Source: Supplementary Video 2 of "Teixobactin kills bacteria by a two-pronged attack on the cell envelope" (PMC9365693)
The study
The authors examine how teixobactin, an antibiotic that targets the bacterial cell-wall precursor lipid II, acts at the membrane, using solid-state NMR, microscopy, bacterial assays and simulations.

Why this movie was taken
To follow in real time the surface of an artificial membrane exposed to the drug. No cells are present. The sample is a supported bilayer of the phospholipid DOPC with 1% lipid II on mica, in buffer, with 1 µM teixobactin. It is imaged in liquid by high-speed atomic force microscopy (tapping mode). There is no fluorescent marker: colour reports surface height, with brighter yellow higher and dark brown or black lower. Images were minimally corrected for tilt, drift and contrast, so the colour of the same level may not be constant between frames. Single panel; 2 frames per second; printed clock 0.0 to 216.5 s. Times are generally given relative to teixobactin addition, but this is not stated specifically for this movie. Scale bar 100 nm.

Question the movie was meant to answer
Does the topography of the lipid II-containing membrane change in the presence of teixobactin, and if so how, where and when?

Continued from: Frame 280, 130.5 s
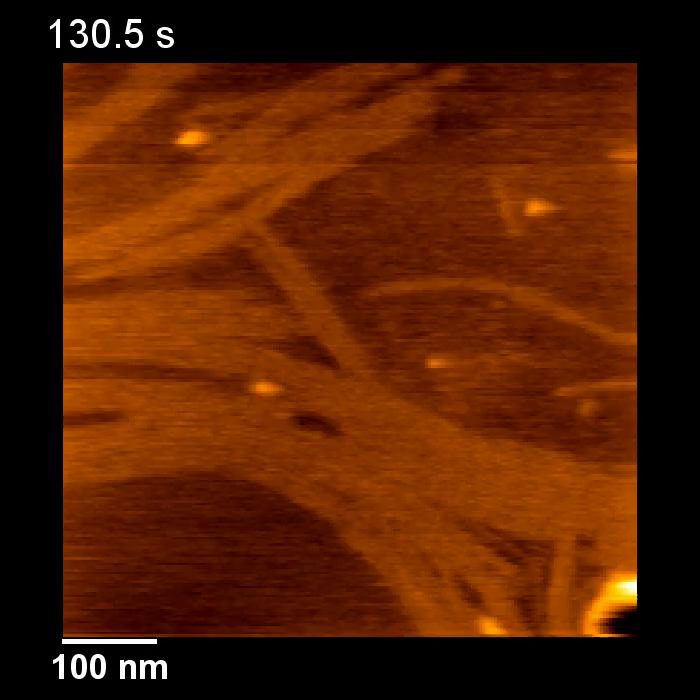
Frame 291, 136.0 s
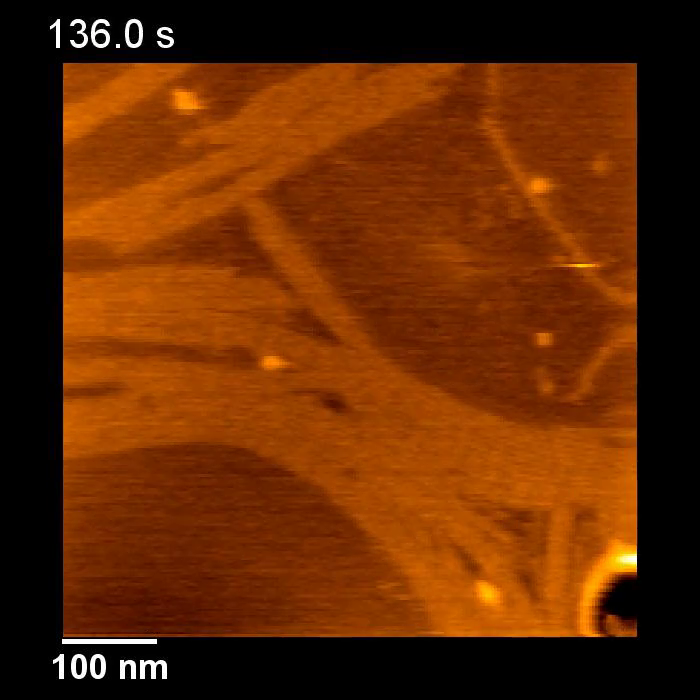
The thin fibril is still mobile as a whole, while the joined sheets now behave as a more stable scaffold. Between 130.5 and 134.0 s it straightens and swings about 40°, and its inner end sweeps well over 100 nm across the bilayer. The end I described as nearly fixed at 126.5 s was therefore not firmly anchored. This fits a slender teixobactin–lipid II strand pivoting in fluid lipid.

By 134.0 s it meets a nearly stationary compact spot, and the two stay in contact. The spot may obstruct the fibril, but attachment is unproven. By 136.0 s the fibril has a kinked extension of about 60 nm reaching the border. A short fibril of similar length had been rotating nearby until about 133 s, so end-to-end joining is plausible, though unseen.

The fibril-free bilayer also develops a faint, diffuse elevation from about 132 s, some 60-80 nm across and without the sharp outline of a fibril or spot. The membrane may be bulging away from the mica there, or the tip may be sensing something loose; height alone cannot separate these.

Slits in the upper bundle narrow and the small hole shrinks, suggesting continued lateral packing. The sheets' outer edges move mainly with the drift, and the pit does not clearly widen.

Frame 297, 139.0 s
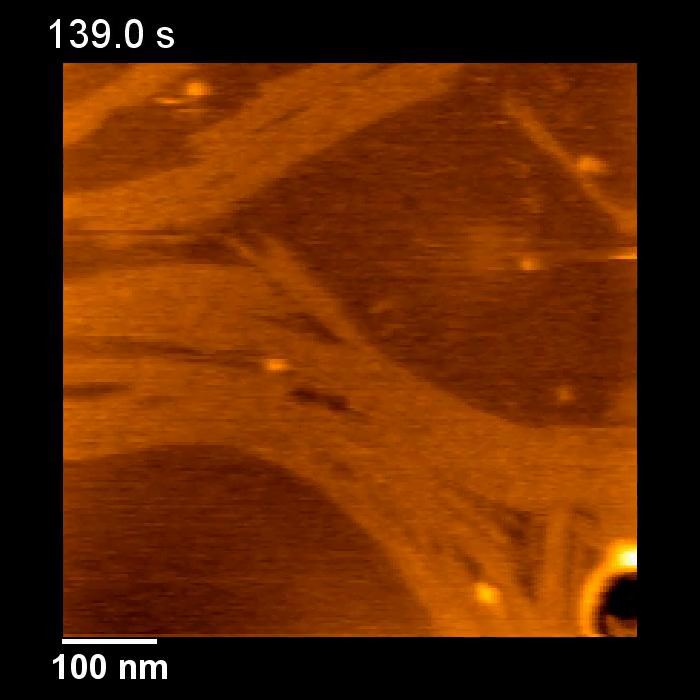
The joined assemblies are rearranging at a junction rather than simply spreading. The strand bridging the upper bundle to the main sheet loses contact between 136.5 and 137.0 s, then frays at its free end into thinner strands. By 139.0 s a gap of roughly 40 nm separates them, and the channel between bundle and sheet runs through to the open bilayer. Within the upper bundle, meanwhile, slits narrow as its lower strand draws in. Lateral contacts between teixobactin–lipid II fibrils are therefore probably weak enough individually to break and re-form, though the tip could help pull them apart; such imaging can break even strong protein-ligand bonds [PMC7496922].

The small hole in the main sheet lengthens to about 55 nm, so its earlier shrinkage was not lasting closure. The diffuse elevation in the open bilayer strengthens to roughly 100 nm across, rising most of the way to sheet height, and no fibril grows from it.

The thin fibril loses its kinked extension by 137.0 s, so any end-to-end joining there was reversible. It and its compact spot then shift together by about 50 nm, favouring attachment over a fixed obstacle. The short curved fibril is no longer distinct at 139.0 s; its fate is unclear. The sheet's outer edge and the pit hardly move.

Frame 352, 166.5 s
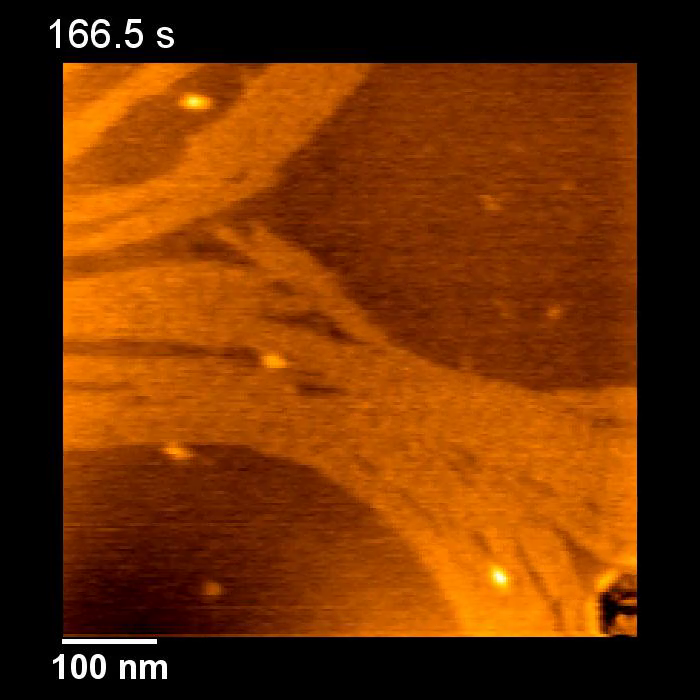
The joined sheet near the pit is packing more tightly while still spreading into fluid bilayer. The wedge-shaped gap beside the pit largely closes between 143.5 and 148.0 s, as the steep strands bordering it lose their separate outline. Such a fast change fits preformed teixobactin–lipid II fibrils swinging into lateral contact better than gradual filling. The sheet's outer edge advances about 35-40 nm, while the pit drifts slightly the opposite way, so drift cannot explain it. The hole shrinks to a thin slit, but given its history this may be temporary.

The upper bundle bends as its outer flank swings back by up to roughly 90 nm, so I overstated how rigid thick bundles are. The frayed strands stay splayed and no stable bridge re-forms.

The diffuse elevation in the open bilayer wanders by tens of nanometres, approaches sheet height at 142-144 s, then broadens and fades by about 160 s without leaving a fibril. A transient bulge of loosely supported membrane would behave this way.

The thin fibril leaves the field between 143 and 144 s, so its later fate is unknown. A compact spot lies against the sheet's inner edge from about 145 s and skirts it for about 85 nm after 157.5 s, if it is the same one, perhaps weakly held there. The spot in the seam stays put. Pit widening remains unproven.

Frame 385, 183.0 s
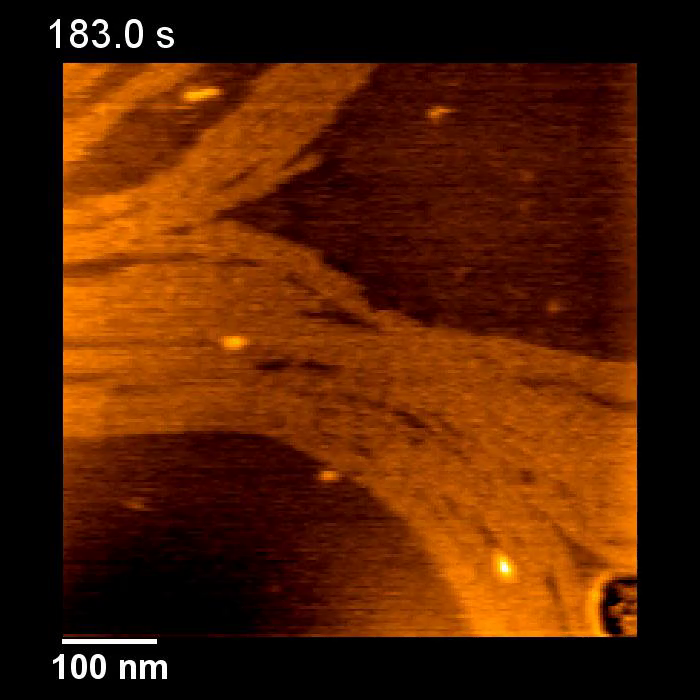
The broken junction is re-forming, which supports reversible lateral contacts between teixobactin–lipid II fibrils. The frayed strands draw together into one arch by about 175 s and press against the upper bundle, reducing the open channel to an internal slit by 177.5 s. Meanwhile, a strand peels from that bundle's opposite flank, so exchange continues.

The main sheet's outer edge advances roughly 30-45 nm, fastest between about 173 and 177 s, while the pit barely moves. A slit behind the advancing margin suggests a strand docking or sliding outward from the sheet. Slits also open inside the sheet by 183.0 s, so some spreading may be loosening rather than new material.

The compact spot follows the curved inner edge for about 170 nm by 180 s, then steps back, strengthening the case for weak edge binding with one-dimensional diffusion. The seam spot retreats about 45 nm by 172 s, then stops. Spots on open bilayer rearrange without producing lasting fibrils, but as similar spots exist without drug, this says little about how much lipid II is left. The pit does not clearly widen.

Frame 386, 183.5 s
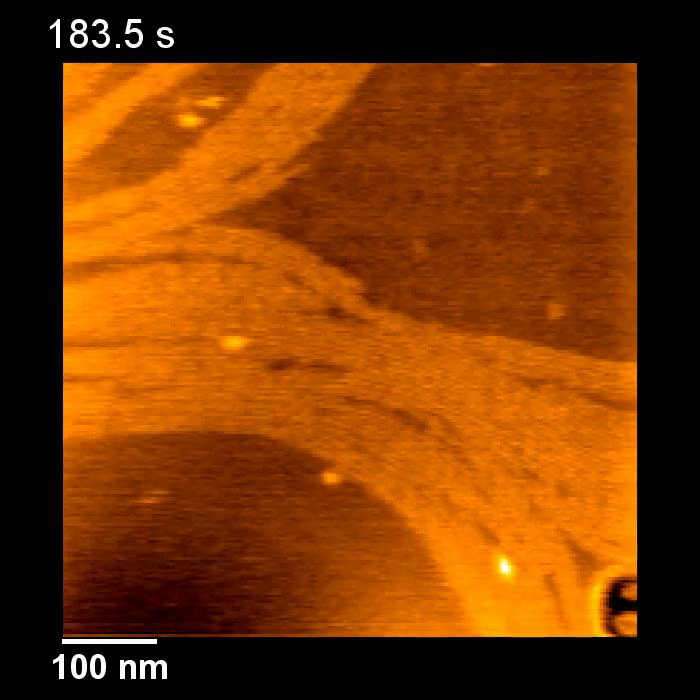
The sheet holds its outline over this half-second while its internal contacts keep fluctuating. Both sheet margins and the bright seam spot stay in place, but the slit behind the outer margin shortens and the small gap at the re-formed junction is no longer distinct. Teixobactin–lipid II strands probably make and lose lateral contact locally, so I gave too much weight to the slits at 183.0 s as a sign of loosening. The strand peeled from the upper bundle also sits closer to its flank, with a less prominent free end.

The unbound clusters move more. The one between the upper strands shifts roughly 20–30 nm and breaks into two patches, probably from motion during the scan rather than true division. Another on the fibril-free inner bilayer shifts about 20 nm, whereas the edge-bound spot moves less than 5 nm, consistent with weak holding there. A cluster on the outer bilayer is gone from its place; its fate is unknown.

The lighter bilayer reflects height rescaling, not thickening.

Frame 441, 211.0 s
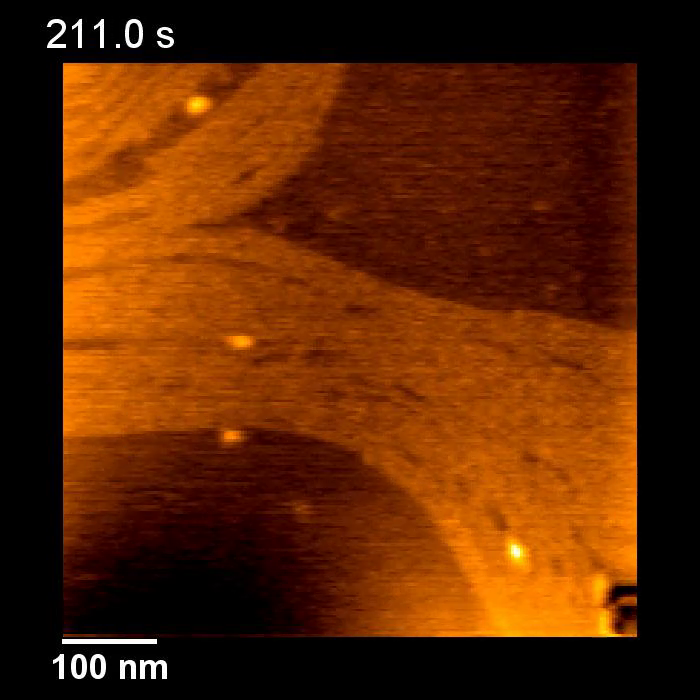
The fibril assemblies are packing together and spreading in discrete steps, consistent with preformed teixobactin–lipid II strands docking or sliding sideways. Fine strands crowd into the upper bundle's corner by 197 s. Its opposite flank swings roughly 30–40 nm toward them between 202.0 and 206.5 s, reducing the lipid channel between to a slit. The cluster inside, now one compact spot, barely moves after about 197 s, probably caged by the closing walls.

The main sheet's outer margin advances about 25–35 nm, in two steps at roughly 197–202 s and 207–211 s, and smooths. Many internal slits shorten or fade, so I see tighter packing as well as expansion. The inner edge toward the pit shifts the same way by up to 20 nm, so part of the advance may be sliding of the whole sheet.

The open bilayer shows a broad depression, 100–150 nm across, from about 203 to 208.5 s. It shifts from scan to scan and is gone by 211.0 s, so it is no lasting hole; the membrane may have flexed transiently, or the tip lost some tracking.

The edge spot moves back and forth along the margin over about 200 nm, supporting one-dimensional diffusion, although a neighbour at 206.5 s makes its identity uncertain. Spots on open bilayer appear and vanish without forming fibrils. The pit does not clearly widen.

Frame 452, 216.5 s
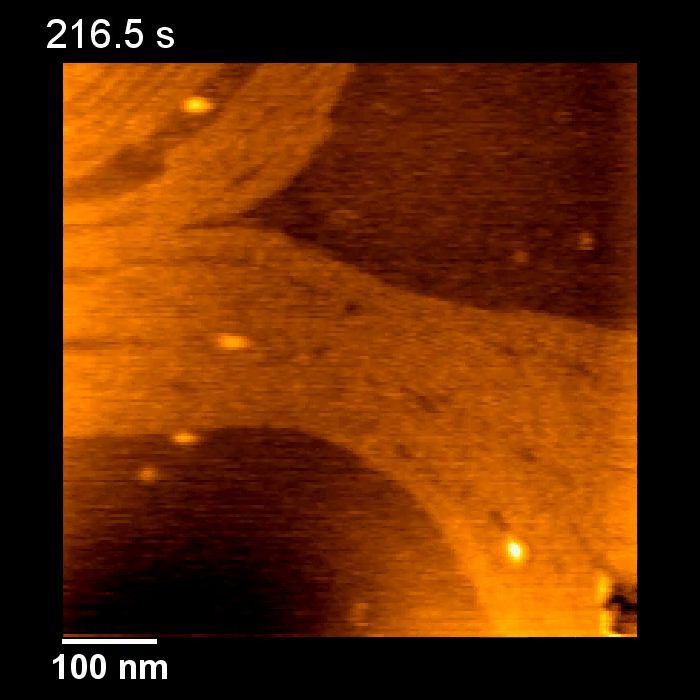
The sheets have reached a relatively stable, though still adjustable, state in this field. The main sheet's outer and inner margins hold their course, and the upper bundle's flank bulges outward locally by only about 10 nm. Several internal slits fade, consistent with continued side-by-side packing of teixobactin–lipid II strands, although small gaps persist.

Mobility is now clearest in the compact spots. The edge-bound spot moves about 90 nm along the sheet by 214.0 s, then back about 55 nm, further supporting weak binding with one-dimensional diffusion. A dimmer spot, visible on the inner bilayer from 213.0 s, passes close to it and reaches the margin by 215.5 s, but is separate again by 216.5 s. Contact therefore does not readily lead to fusion or incorporation.

No new fibril appears on the open bilayer either, so further growth may be limited by the local supply of lipid II or drug, though so short an interval cannot prove it. In bacteria, comparable assemblies would probably hold lipid II away from wall synthesis; in other work, teixobactin analogues gather lipid II into large clusters on membranes [PMC7275090]. Pit widening remains unproven.

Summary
Teixobactin binds lipid II, and the complexes probably self-associate in the fluid DOPC bilayer, lengthwise into fibrils and sideways into sheets. A caption announces drug addition before the clock starts. At 0.0 s the bilayer was mostly flat, with compact spots and a corner defect beside tall material. Faint ridges were clear by 3.5–7.0 s but drifted out of view. Blank scans around 38.0 s reveal nothing about the membrane.

From 40.5 s a curved fibril bundle spread in from a corner, and between 71 and 94 s further fibrils appeared at several sites, some tumbling freely and lengthening. They merged into broad sheets by 103–121.5 s. Growth was partly stepwise: strands spanned the open bilayer within a second (97.5–98.5 s), and a fibril about 165 nm long appeared between two scans (116.5–117.0 s). It was also reversible: a strand detached at 136.5–137.0 s, frayed, and the junction re-formed by 177.5 s. Later, slits closed and margins advanced in bursts, until the sheets were relatively stable at 216.5 s. Compact spots stayed separate, and the defect did not clearly widen; its visible part became smaller, though slow drift contributes. In bacteria, such assemblies could sequester lipid II from wall synthesis.

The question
The movie clearly shows that the topography changes, but only partly explains why. A nearly flat surface (0.0 s) gains raised fibrils on intact bilayer (94.0 s), which join into sheets covering roughly 30% of the field at 103 s, 45% at 121.5 s and 55% at 216.5 s. The fibrils do not visibly originate at the defect; some enter from outside the field, so their nucleation sites are often unseen.

Most change falls between 40.5 and 121.5 s on the printed clock, which starts after the drug-addition caption; the exact delay is not given. This movie has no frames before the drug. A companion recording with 800 nM teixobactin shows compact spots but no fibrils before addition, and fibrils minutes afterwards, which supports the drug as the trigger. Without a label, or a control lacking lipid II, the movie cannot prove composition. Rescaled heights also prevent any judgement about membrane thinning.

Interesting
1. Fibril contacts break and re-form (136.5–177.5 s). Individually weak lateral bonds could let sheets correct their packing. I am confident of the rearrangement, less so of its cause, since the tip may help; high-speed scanning can break even strong protein-ligand bonds [PMC7496922]. Varying tapping force and scan direction would test this.

2. A compact spot moves back and forth along the sheet's inner edge (157.5–216.5 s) without visibly merging, and an earlier one carried a fibril end-on for about 9 s (80–89 s). Such spots exist before drug in the companion recording, so they need not contain it. Weak binding with one-dimensional diffusion is likely; confidence is moderate, because identities are sometimes uncertain. Faster imaging and labelled drug or lipid II would help.

3. Sheets occupy far more area than 1% lipid II would suggest. They may recruit lipid II from beyond the field, incorporate DOPC, or both; the late slowing might reflect depletion. The area mismatch is clear, the explanation speculative. Varying lipid II content, adding more drug late, and measuring labelled DOPC and lipid II in sheets would separate these.

4. The open bilayer swells diffusely over about 100 nm (132–160 s) and later dips (203–208.5 s). Similar swellings appear in the companion recording after fibrils form. Membrane flexing off the mica is a guess; tip or feedback effects are not excluded. Repeating this on drug-free bilayer and with other tips would tell.

